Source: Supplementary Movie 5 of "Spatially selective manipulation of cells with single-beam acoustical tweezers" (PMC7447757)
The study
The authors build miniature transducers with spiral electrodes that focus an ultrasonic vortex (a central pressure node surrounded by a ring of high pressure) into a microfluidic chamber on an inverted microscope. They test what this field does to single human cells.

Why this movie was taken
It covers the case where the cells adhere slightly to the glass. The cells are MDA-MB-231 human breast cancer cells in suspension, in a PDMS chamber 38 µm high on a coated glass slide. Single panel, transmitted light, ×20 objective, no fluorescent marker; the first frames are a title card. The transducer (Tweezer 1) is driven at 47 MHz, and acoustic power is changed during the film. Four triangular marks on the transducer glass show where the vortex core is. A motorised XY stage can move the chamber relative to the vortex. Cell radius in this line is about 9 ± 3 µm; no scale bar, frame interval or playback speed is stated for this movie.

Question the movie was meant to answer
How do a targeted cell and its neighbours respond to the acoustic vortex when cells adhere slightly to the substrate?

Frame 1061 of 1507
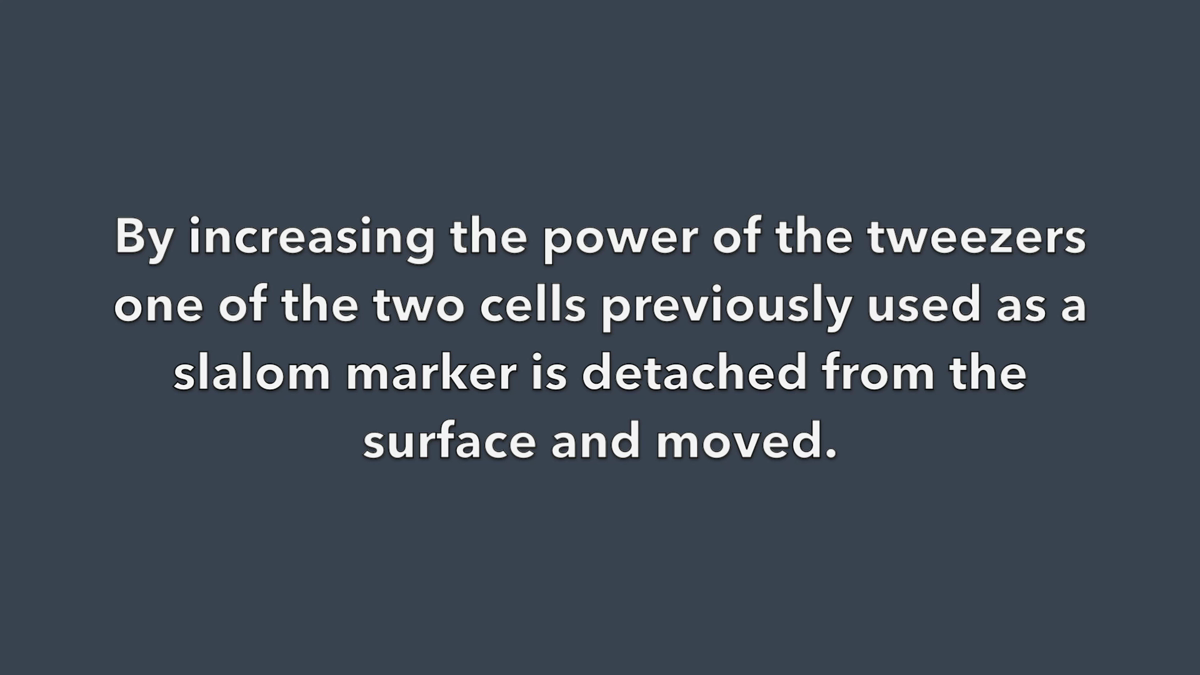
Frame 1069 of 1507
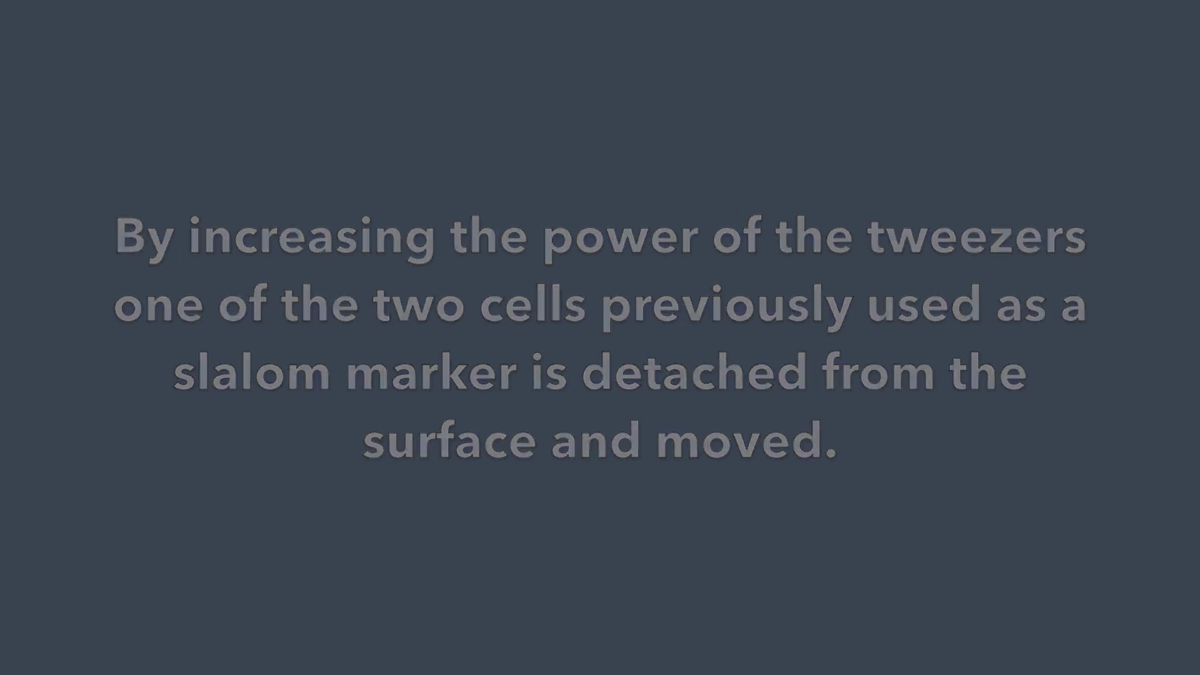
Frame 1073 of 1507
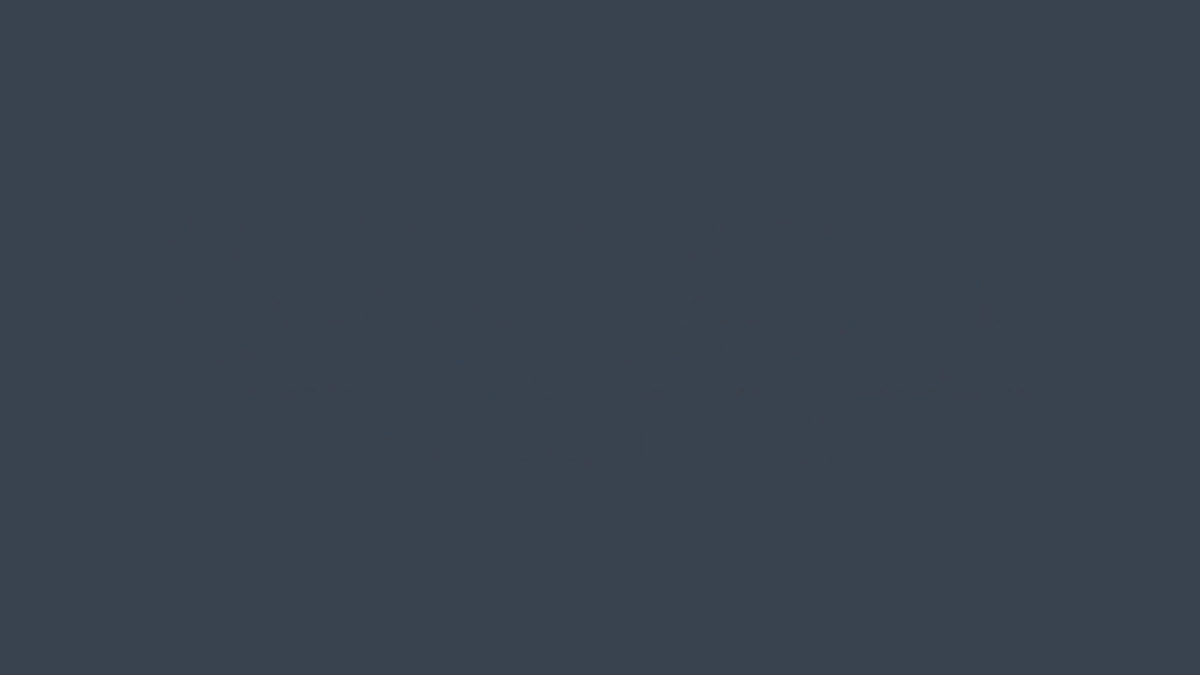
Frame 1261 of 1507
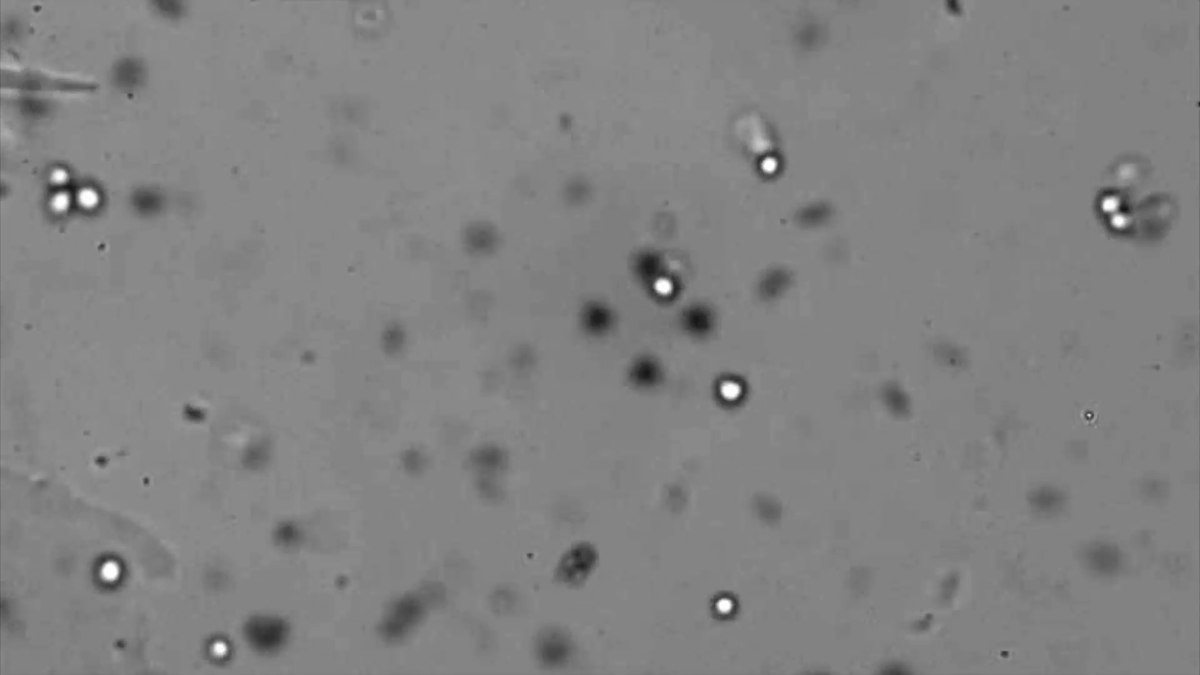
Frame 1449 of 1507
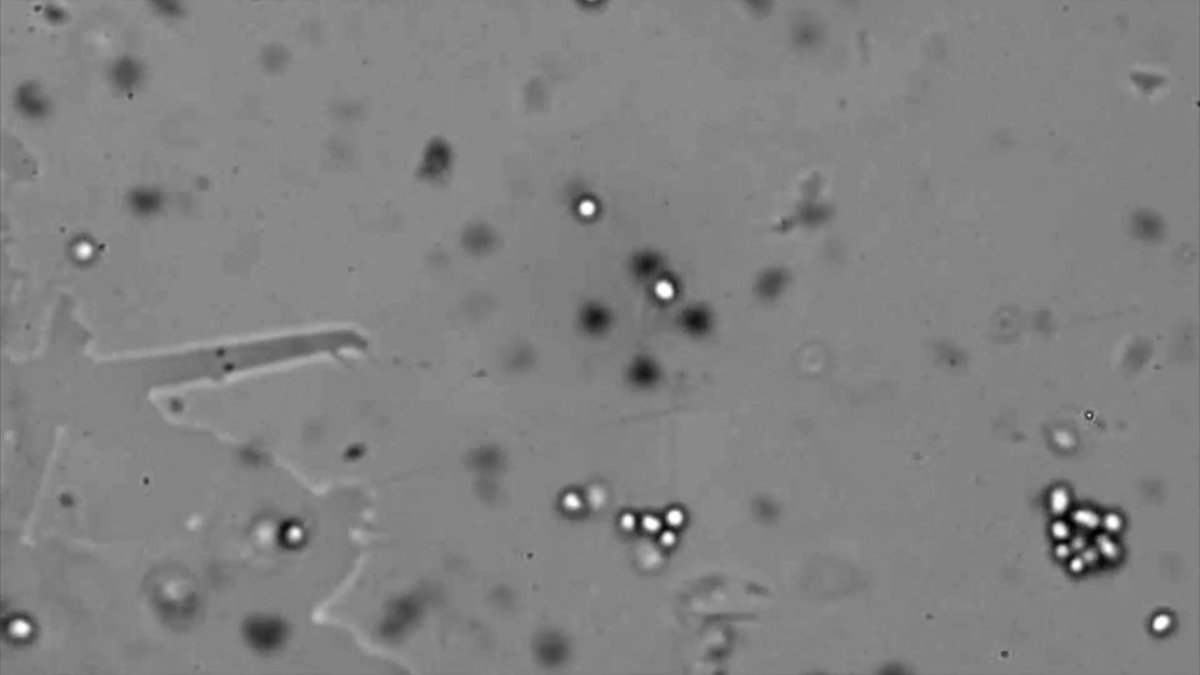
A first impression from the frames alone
Two far cells on opposite sides slide the same way over the glass in one shared time window. Measured against marker cell B, which stays bound, both cells are still from about 1076 to 1119. Both then slide toward image left, and both have almost stopped against B by about 1290. The pale-body cell therefore moves toward the core and the other moves away from it. A purely radial ring force centred on the core would not push both the same way. The window opens just after A's release (1105-1108), so it may mark the otherwise invisible high-power period. The three-cell cluster and a single close to the left-hand mover hardly translate. Cells with few bonds may thus act as flow tracers, while anchored ones do not respond. Streaming or a chamber-wide flow is an inference.

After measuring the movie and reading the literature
Distant loose cells stir as one cell detaches
When one stuck cell jumped free in an acoustic trap, five barely attached cells on both sides, hundreds of micrometres away, shifted within about six frames while six firmly held ones did not, but they soon went separate ways and the cause was not tested.

The tests that would settle the cause (a voltage record, sound on and off with a stationary stage, passive beads) cannot be run on this film, and it holds one event. What follows is therefore a measured movement with an untested cause.

The film shows breast cancer cells clinging weakly to glass while an acoustic vortex frees one of them. At frames 1105-1108 marker cell A jumps. At 1108-1114 all five tracked loose cells leave rest: a pale-bodied cell on the right, a single on the left and three in a cluster. None of six bound objects does. The stage is then still; its main travel starts about 1144. So the start is real and not a registration fault.

Shared direction is a narrower fact. The pale and left cells slide down and left together in a burst at 1171-1186 (-35,+18 and -36,+29), and up to 1213 their velocities match better than any shifted comparison (0.76 against at most 0.62). The cluster pivots and agrees with the pale cell (0.61 against 0.57) but not convincingly with the left one (0.36; 24% of shifts as large). After 1213 the pattern breaks: the pale cell runs (-228,-65) while the left moves (-15,-4), and correlation is no better than shifted data. They do not stop together.

Nor is same-way sliding a rule. Before the card announcing more power, movers on opposite sides agree in 7 of 16 window-pairs and oppose in 6. Far loose cells also move in other stage-still spells, including 6 of 13 far tracks at 1495-1507. The shared slide therefore cannot be used as a marker of the high-power period.

A radial force on both cells fits poorly, since one nears and the other leaves the core. The paper plots lateral force to 150 µm, with weak alternating rings; the onset lies at roughly 370-400 µm by an inferred scale. Liquid moving in the shallow chamber is my preferred reading, at about 55%. The drive might be the power step, or squeezing of a lid laid on a drop above an oil film. Published heating curves rise over tens of seconds, which suits an abrupt start poorly. Separate bond ruptures in local flows remain a serious rival.

The text passages, the four figures opened (1, 2, 3, 6) and the supplements read do not mention distant drift. The nearest opened work, PMC9583098, shows streaming shearing and detaching adherent cells; what is left as new is one coincidence in time. I rate it low: a practical caution about selectivity, awaiting a proper control.

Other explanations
1. Radial ring force alone on both cells (about 5%): one approaches, one recedes, and onset lies far outside the plotted force. Correction: Fig. 2f shows the force crossing zero near 40 µm, not ending; it is repulsive to about 80 µm and weakly alternating to 150 µm. An inward pull or inflow on the pale cell alone at 1213-1252 (311 to 190 px) remains possible.
2. Independent bond rupture plus local flows, coincident only at the start (about 25%): fits everything after 1213; the common onset of 5 of 5 speaks against.
3. Time cut or uneven playback sharpening the onset or the 1171-1186 burst (about 10%): near-repeat frames exist; cannot create the movement; the stage trace is smooth.
4. Registration error (about 3%): 6 of 6 bound objects stay put.
5. Active migration (under 2%): abrupt bursts and pivoting.

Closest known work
PMC9583098 (opened, passages; nearest in mechanism): Lamb-wave acoustic streaming shears and detaches adherent cells. Same: ultrasound-driven flow acts on attached cells. Differs: no vortex trap, detachment counted, no correlated creep of far cells.
PMC7447757 (source, opened): same cells and trap; distant drift not reported in the passages and figures read.
PMC6461452 (opened, passages): earlier vortex tweezers moving one particle independently of its neighbours; no distant drift in the passages returned.
PMC12031818 (not opened; search listing only): laser-heating thermoviscous and thermal-expansion flow.
Left as new: only the one-event onset of distant loose cells with a trapped cell's release. Six searches found no such report, which is not proof of absence.

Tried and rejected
Raw-image linking broke at stage jumps. The pale track of a check was lost after 1225, so its pale-cell correlations were replaced by a check (pale at 1237-1246 interpolated, cell visible). Core position in checks was wrong; corrected to (648,317). My first report said part 1 shows similar same-way drift; that leaned on one window with cells at the image edge (304), and after excluding edge cells only 7 of 16 pairs agree. It also said the lateral force ends at 40 µm; Fig. 2f shows otherwise. One uniform flow for the whole window: rejected. Lag behind the stage as the full cause: rejected (starts while still; mover-stage correlation turns negative after 1213). Movie 6 end stretch as a stage-still control: rejected, largely frozen.

